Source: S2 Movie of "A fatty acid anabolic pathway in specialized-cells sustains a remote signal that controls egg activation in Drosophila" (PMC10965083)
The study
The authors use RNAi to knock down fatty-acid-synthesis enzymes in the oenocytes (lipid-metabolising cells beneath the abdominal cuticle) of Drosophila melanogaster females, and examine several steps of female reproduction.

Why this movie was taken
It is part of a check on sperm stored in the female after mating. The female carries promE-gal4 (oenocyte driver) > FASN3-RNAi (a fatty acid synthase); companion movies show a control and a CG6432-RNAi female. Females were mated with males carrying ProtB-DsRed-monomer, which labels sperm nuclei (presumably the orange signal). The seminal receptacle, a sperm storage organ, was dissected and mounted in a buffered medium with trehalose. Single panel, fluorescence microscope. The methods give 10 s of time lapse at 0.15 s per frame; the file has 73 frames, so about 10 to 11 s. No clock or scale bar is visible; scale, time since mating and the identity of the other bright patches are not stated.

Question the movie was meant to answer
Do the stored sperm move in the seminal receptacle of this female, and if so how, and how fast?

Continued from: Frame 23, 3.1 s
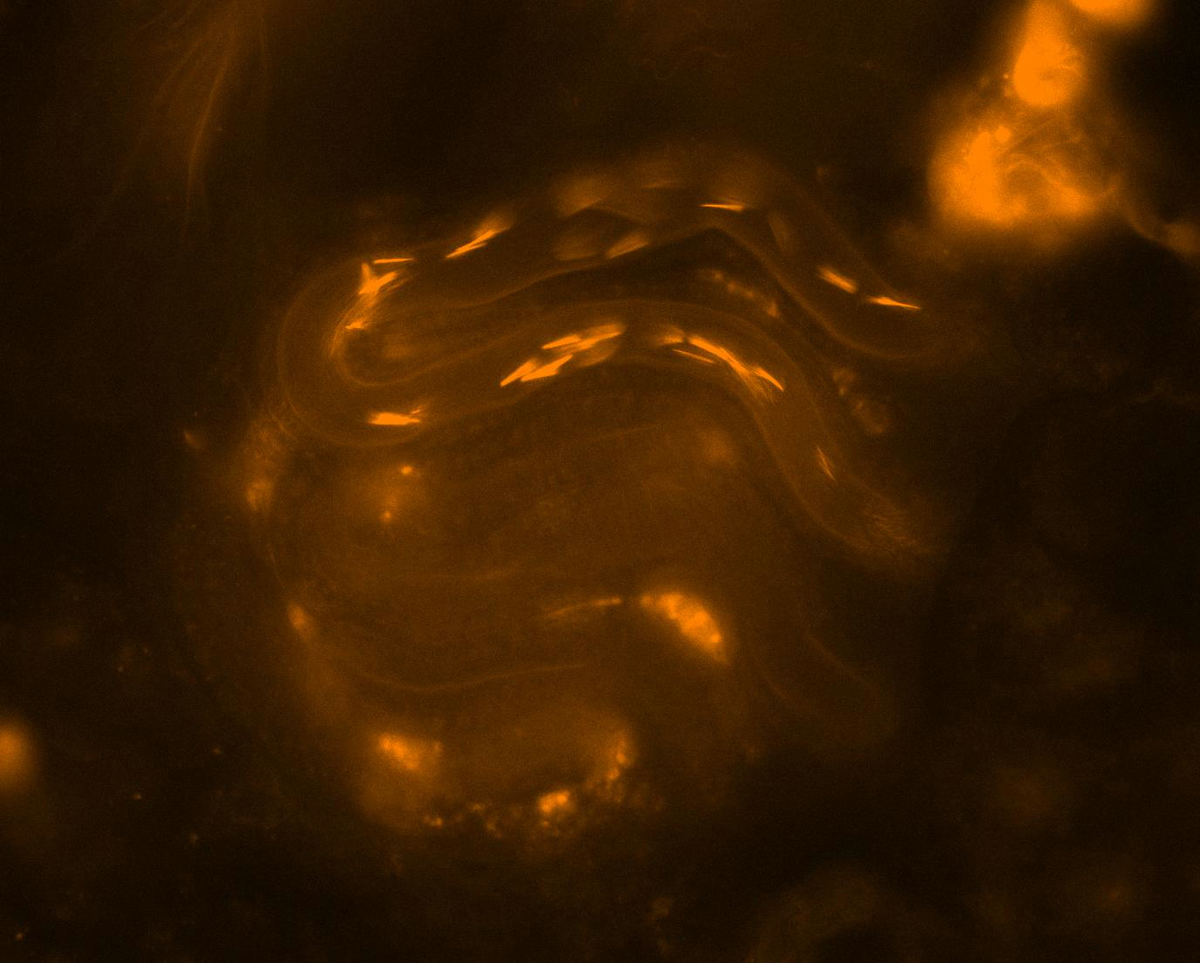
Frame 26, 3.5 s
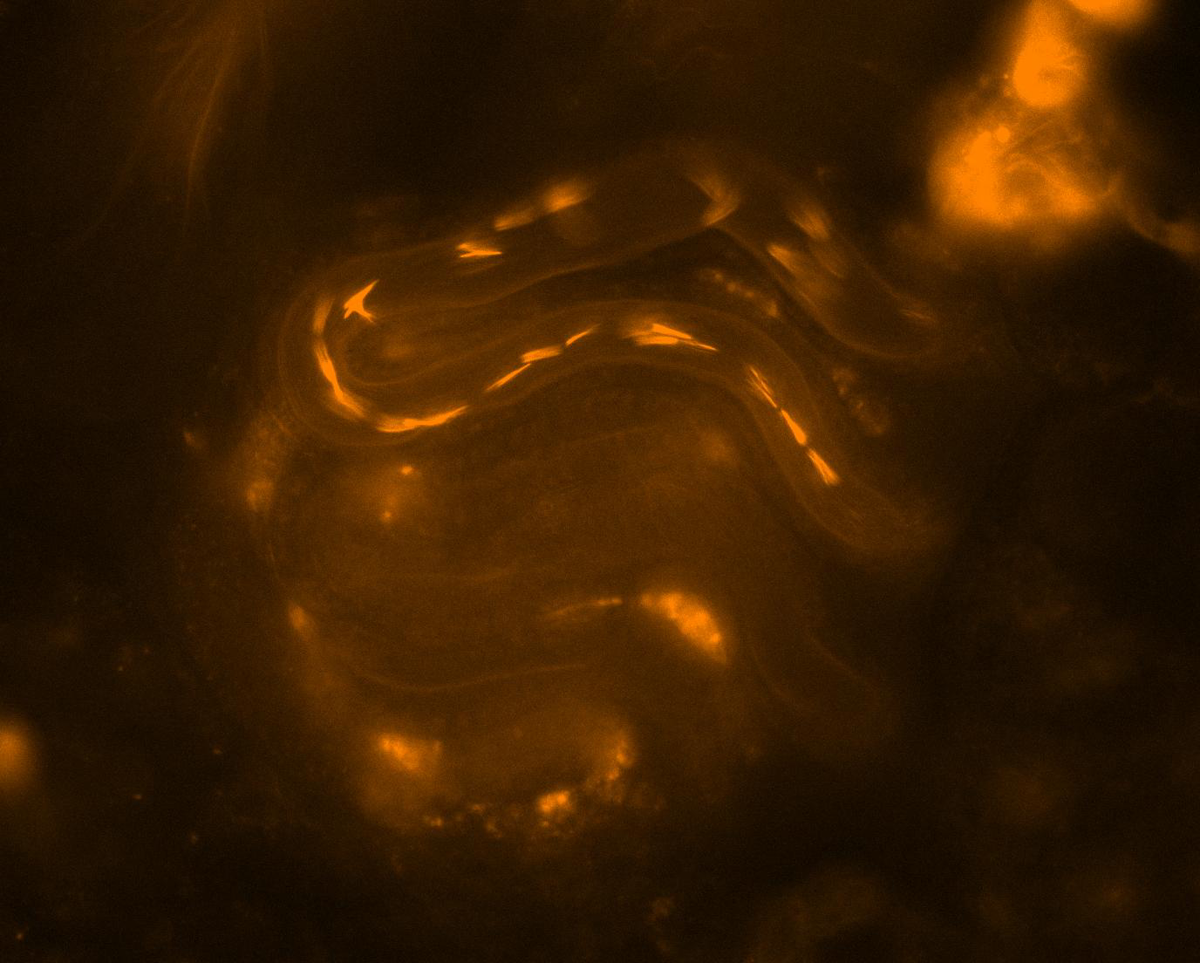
The jam at the shoulder of the bend gives way, and sperm again file around the outer wall, refilling the nearly empty apex with a continuous chain of heads by 3.5 s. A compact head on the inner side barely leaves its place while others pass, and by 3.5 s it lies in, or has been replaced by, a star of crossed heads. Probably lateral flagellar strokes or tangled tails hold a sperm briefly against the inner wall without blocking the lumen.

Farther along the upper limb, sperm swim the opposite way: an inner-wall head backs away from the hairpin about two lengths from 3.1 to 3.3 s (roughly 60 µm/s on the 10 µm assumption), and blurred heads beyond the curve retreat with it. The hairpin thus feeds only the lower limb while the upper limb withdraws.

The mid-lower-limb group advances about two head lengths in 0.4 s, near 50 µm/s. Farther along, the lone head slows almost to a stop by 3.3 s as followers close in; a file of three then occupies this stretch, and I cannot identify the original head. Slowing beside moving neighbours, and opposite travel in the two limbs, again favour individual propulsion over uniform luminal flow.

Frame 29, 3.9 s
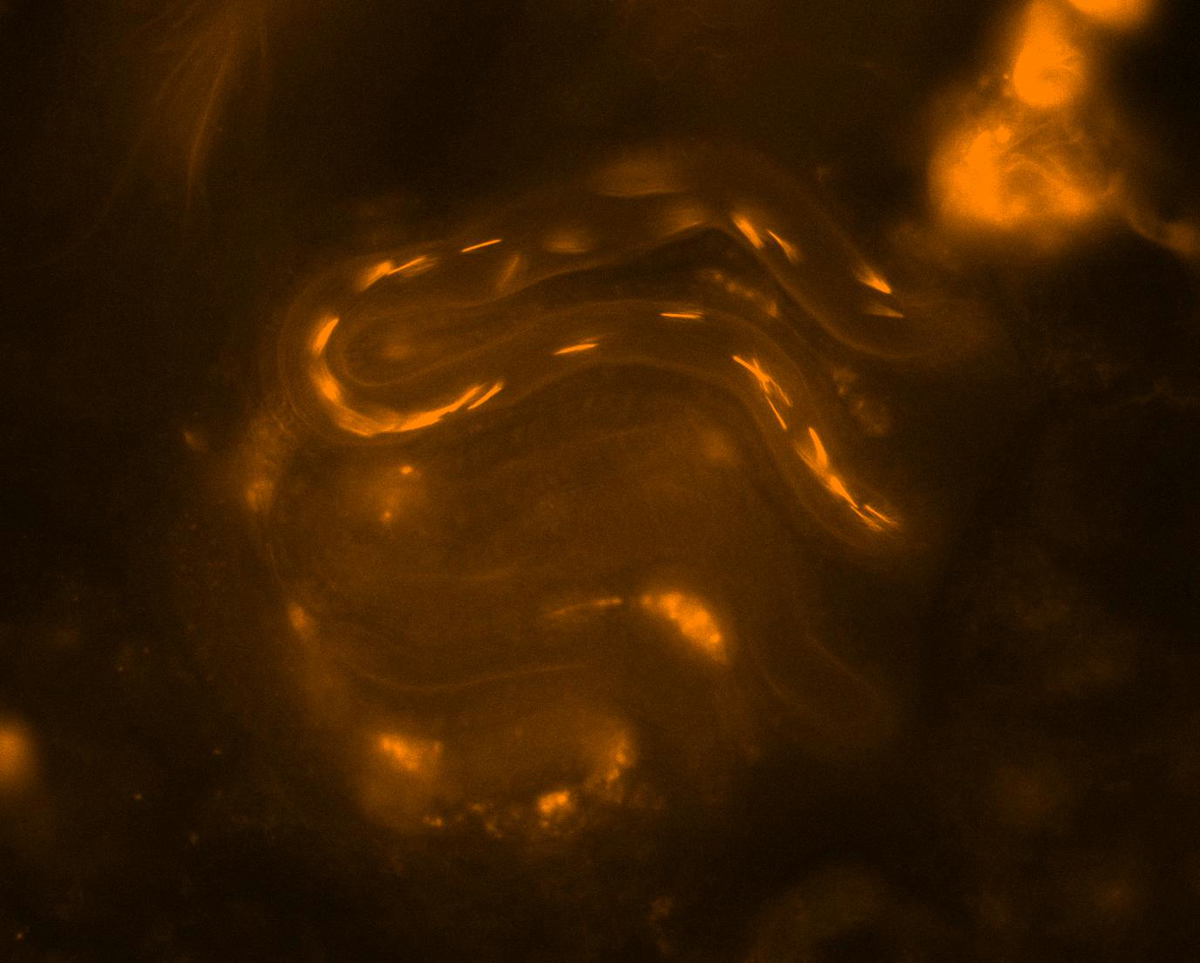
Active traffic continues, but sperm bunch where the tubule turns. On the lower limb, the forked pair slides on by about 2.5 head lengths in 0.4 s (50–60 µm/s on the 10 µm assumption). At the far fold the front gains more than a length by 3.6 s, then hardly advances while followers close up and cross, so the turn probably slows them.

At the hairpin, the inner star is gone by 3.6 s. A brush-like bundle lies against the outer wall at 3.8 s and a continuous file by 3.9 s, fitting brief entanglement followed by wall-guided realignment.

The upper limb keeps withdrawing beyond the shoulder: a head on the inner side and another near the far end each move about two lengths away from the bend (45–55 µm/s), while an oblique head between them stays nearly still. At the curve one inner-wall head goes the other way, toward the bend, so the two directions share the lumen. In other work nearly all sperm tracked in the uterus and receptacle shortly after mating moved tail first and a few head first (PMC3098850), so a sperm may be able to change direction without turning its head around.

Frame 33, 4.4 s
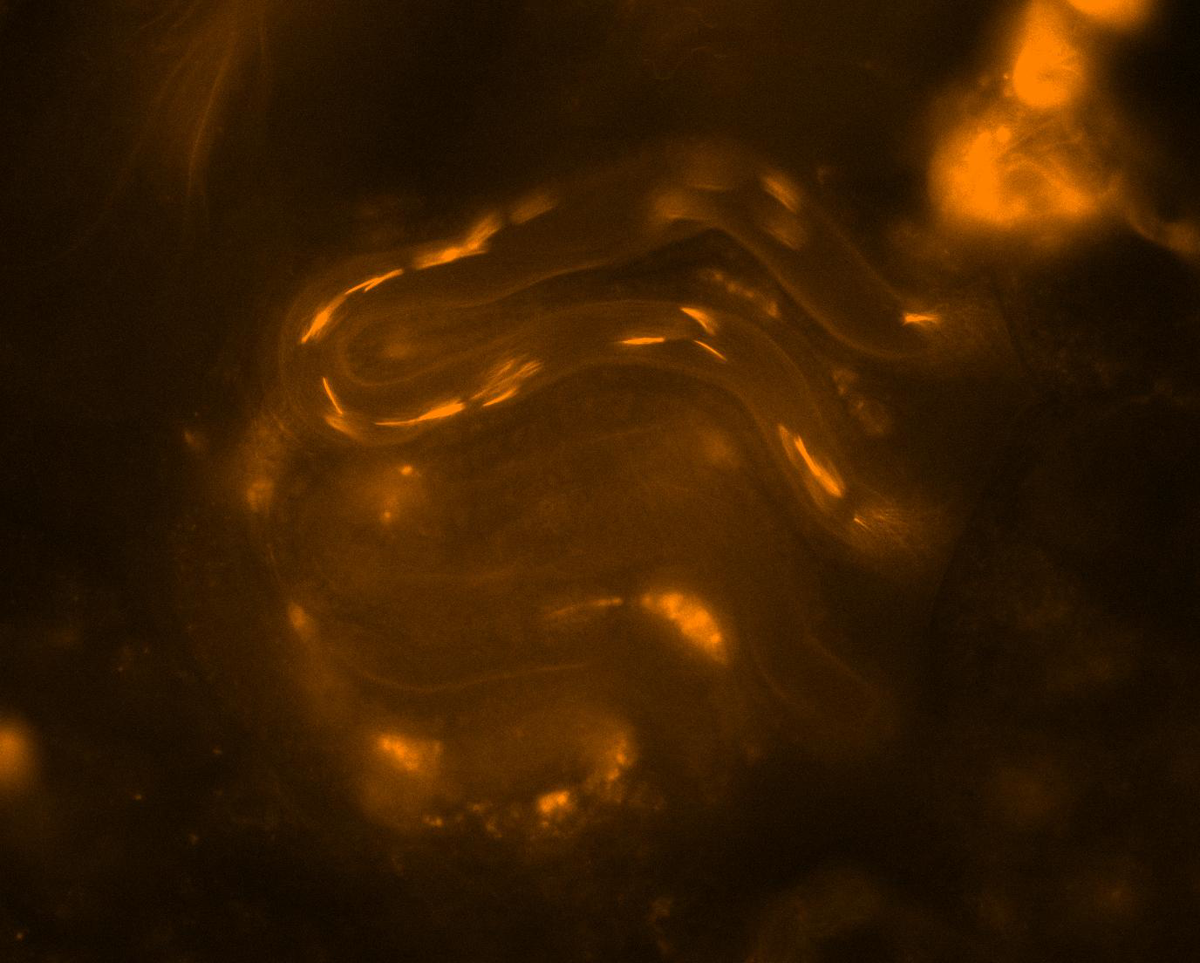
The sperm keep swimming, but a stall now affects single cells while neighbours stream past. On the lower limb, one head against the inner wall advances only about half its length in 0.5 s, then splays across the lumen at 4.4 s. Beside it, a file of two or three heads passes, too evenly spaced for a reliable speed. Flow through the lumen would not easily hold one cell and carry the next, so this head is probably snagged by the wall or neighbouring tails.

The upper limb is split. Near the bend, followers form a lengthening queue on the shoulder as the hairpin's chain breaks up at the apex; one joins at about 0.8 head length per frame (near 57 µm/s on the 10 µm assumption), and the nearly still oblique head swings over and probably joins later. Beyond it, heads keep backing away: one covers nearly three lengths in 0.6 s, about 50 µm/s. At the curve, a head that had been approaching lashes into a star at 4.0 s and stops; heads there then move off the other way, fitting a sperm that turns back, though two could have been exchanged.

At the far fold, the crowd thins to a faint fan as the group behind closes in, so sperm have probably turned out of focus into the next loop.

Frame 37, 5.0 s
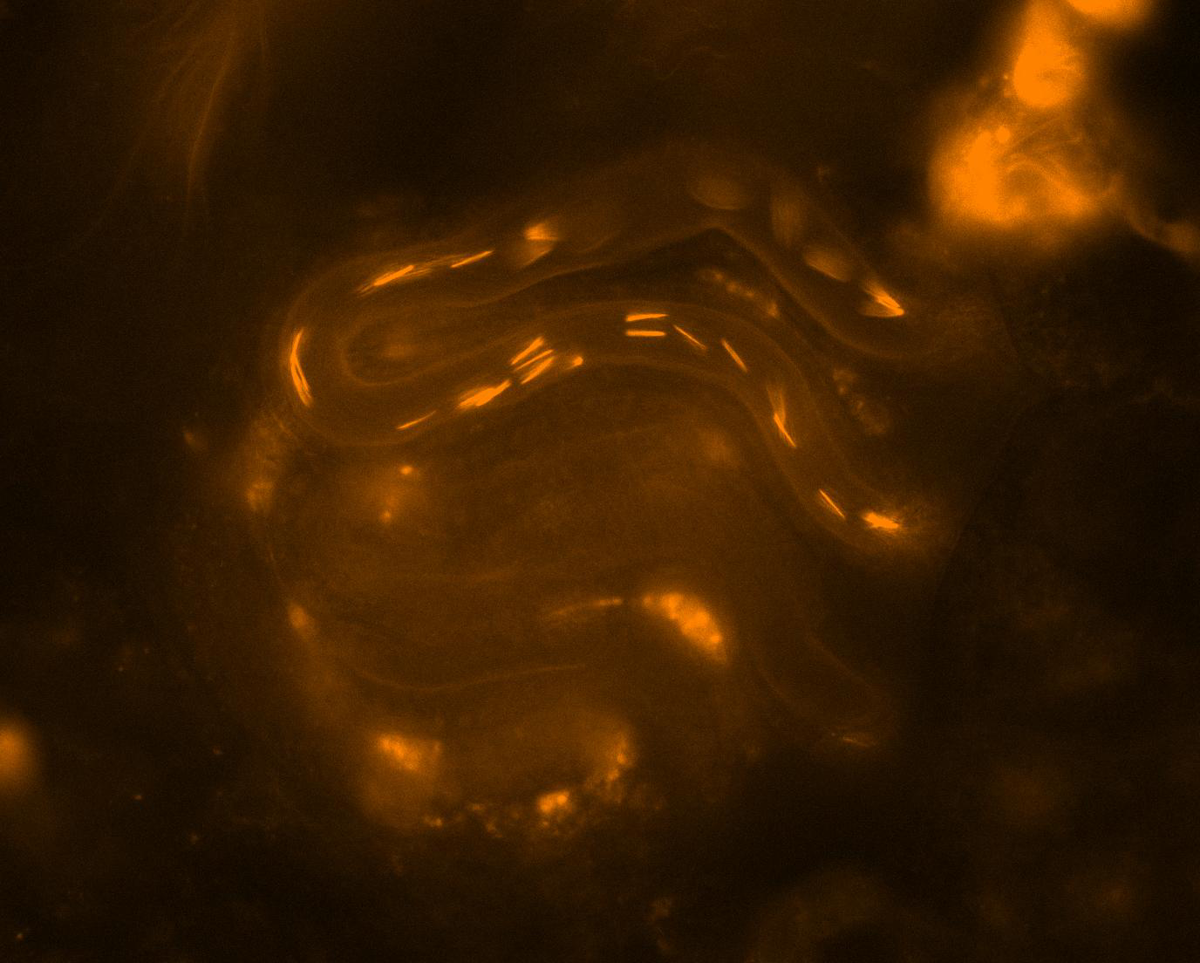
Two-way traffic continues in the upper limb, and the forward stream on the lower limb now loses its drive. In the upper limb, a spaced file of blurred heads shifts away from the bend over successive frames. Its trailing head retreats just over a length in 0.6 s, and one ahead about three (20–50 µm/s on the 10 µm assumption). No head crosses the empty stretch toward the bend, so exchanged identities are a weak explanation. Reversed flagellar waves or pull from long tails could produce this.

On the lower limb, the leading group advances about 1.5 lengths by 4.7 s, then slows at the far fold. A blurred straggler behind it makes no headway and may slip back slightly. The group nearer the bend also barely gains ground. The snagged head joins a star of crossed heads, which resolves into parallel, separated heads by 5.0 s; their direction is ambiguous. Having lost sperm to both limbs, the hairpin now holds only about a third of the head signal it had near 1 s. Motility persists, but net transport is patchy.

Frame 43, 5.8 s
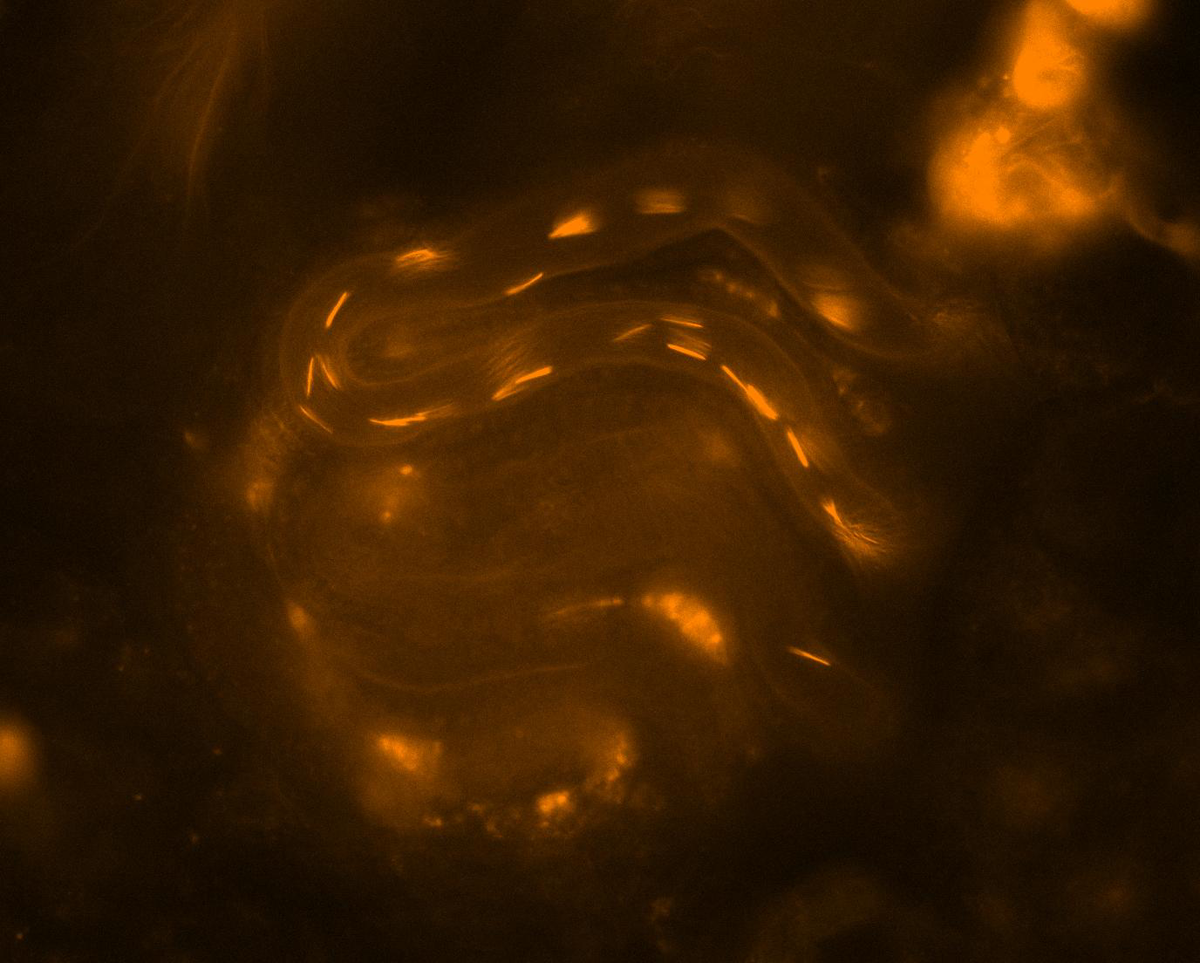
The stored sperm now swim both ways within one limb, so active motility, rather than bulk luminal flow, must account for much of their movement. In the upper limb, a blurred head drifts steadily away from the hairpin, about 2.4 head lengths in 0.7 s (near 35 µm/s on the 10 µm assumption), while an inner-wall head slips past it toward the bend at a similar pace.

The lower limb has probably reversed too. A lone head backs away from the far fold, a pair follows it out, and the crowd there thins before more heads appear. Sperm that left the hairpin bunch at its lower shoulder, and some heads reappear at the apex, fitting opposing streams meeting. Dense files could still be mismatched.

In an otherwise empty loop, an isolated head advances nearly two lengths in 0.6 s, curls into a C at 5.7 s, then straightens displaced across the lumen. It may be making a U-turn, a second possible route to reversal besides a changed flagellar wave; the next frames must show whether it travels back.

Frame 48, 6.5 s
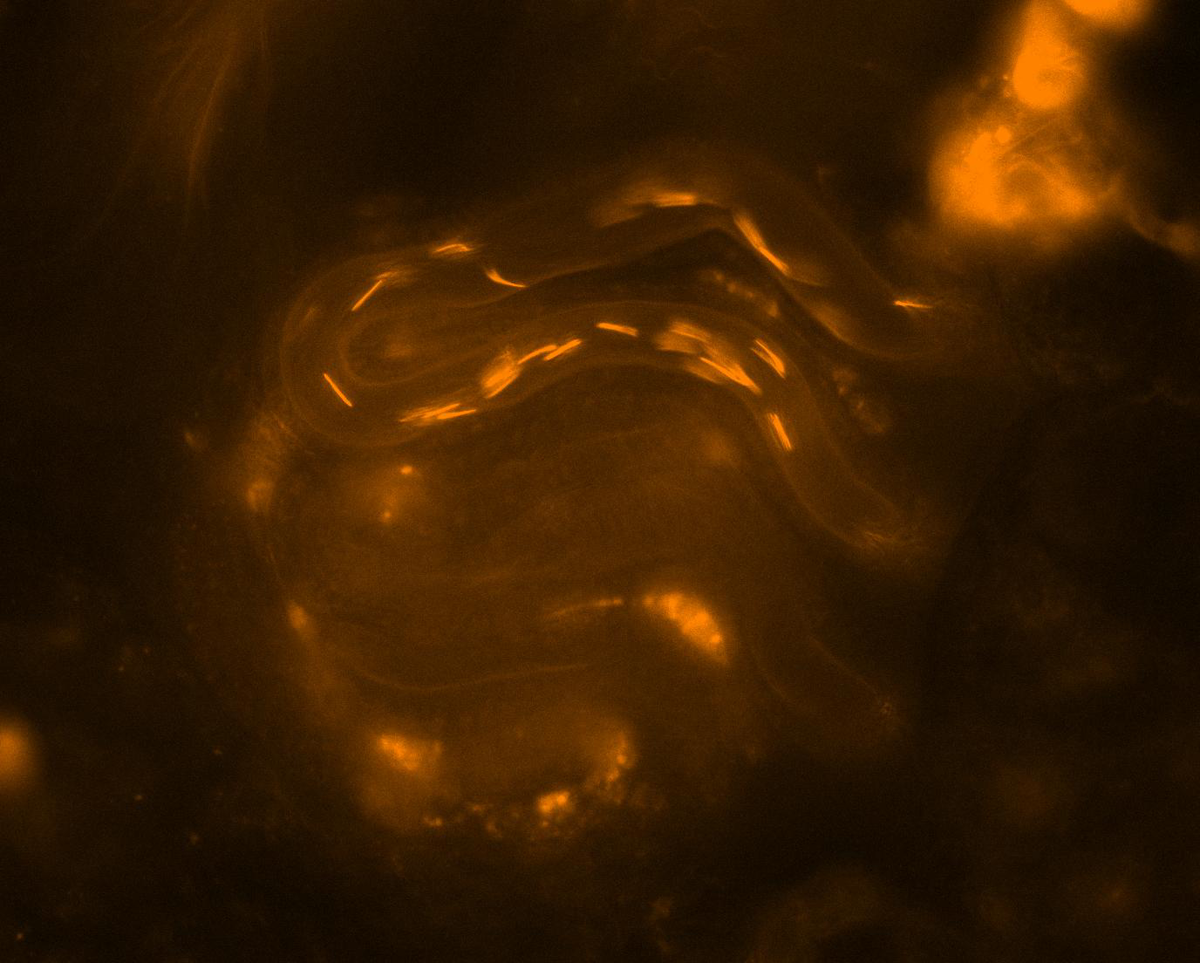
The reversal on the lower limb now looks sustained: sperm are carried from the far fold back toward the hairpin, and the fold is nearly empty by 6.5 s. The clump at the limb's crest hardly moves until 6.1 s, then travels two to three head lengths in 0.4 s, roughly 50–70 µm/s on the 10 µm assumption, with dense-group matching uncertain. Near the fold, a head curls into a C at 6.2 s, lies oblique, then probably joins the retreating file. Force from its flagellum against the wall or tangled tails may bend the thin nucleus.

The upper-limb file also keeps retreating, near 40 µm/s, with heads sharpening as they round the next curve. At the apex two sperm pass in opposite directions: an inner-wall head moves about two lengths toward the lower limb, while from 6.1 s a fainter outer-wall head climbs past it from the lower shoulder toward the upper limb, about 40 µm/s. One head farther up flexes almost in place. Bulk flow cannot explain this.

In the sparse loop, the curled head that had come out of the turn now travels back, at first near 65 µm/s, and fades at that same turn by 6.2 s. This isolated sperm has truly reversed, crossing to the opposite wall as it did so; whether its tail wave reversed or the cell turned round is not visible.

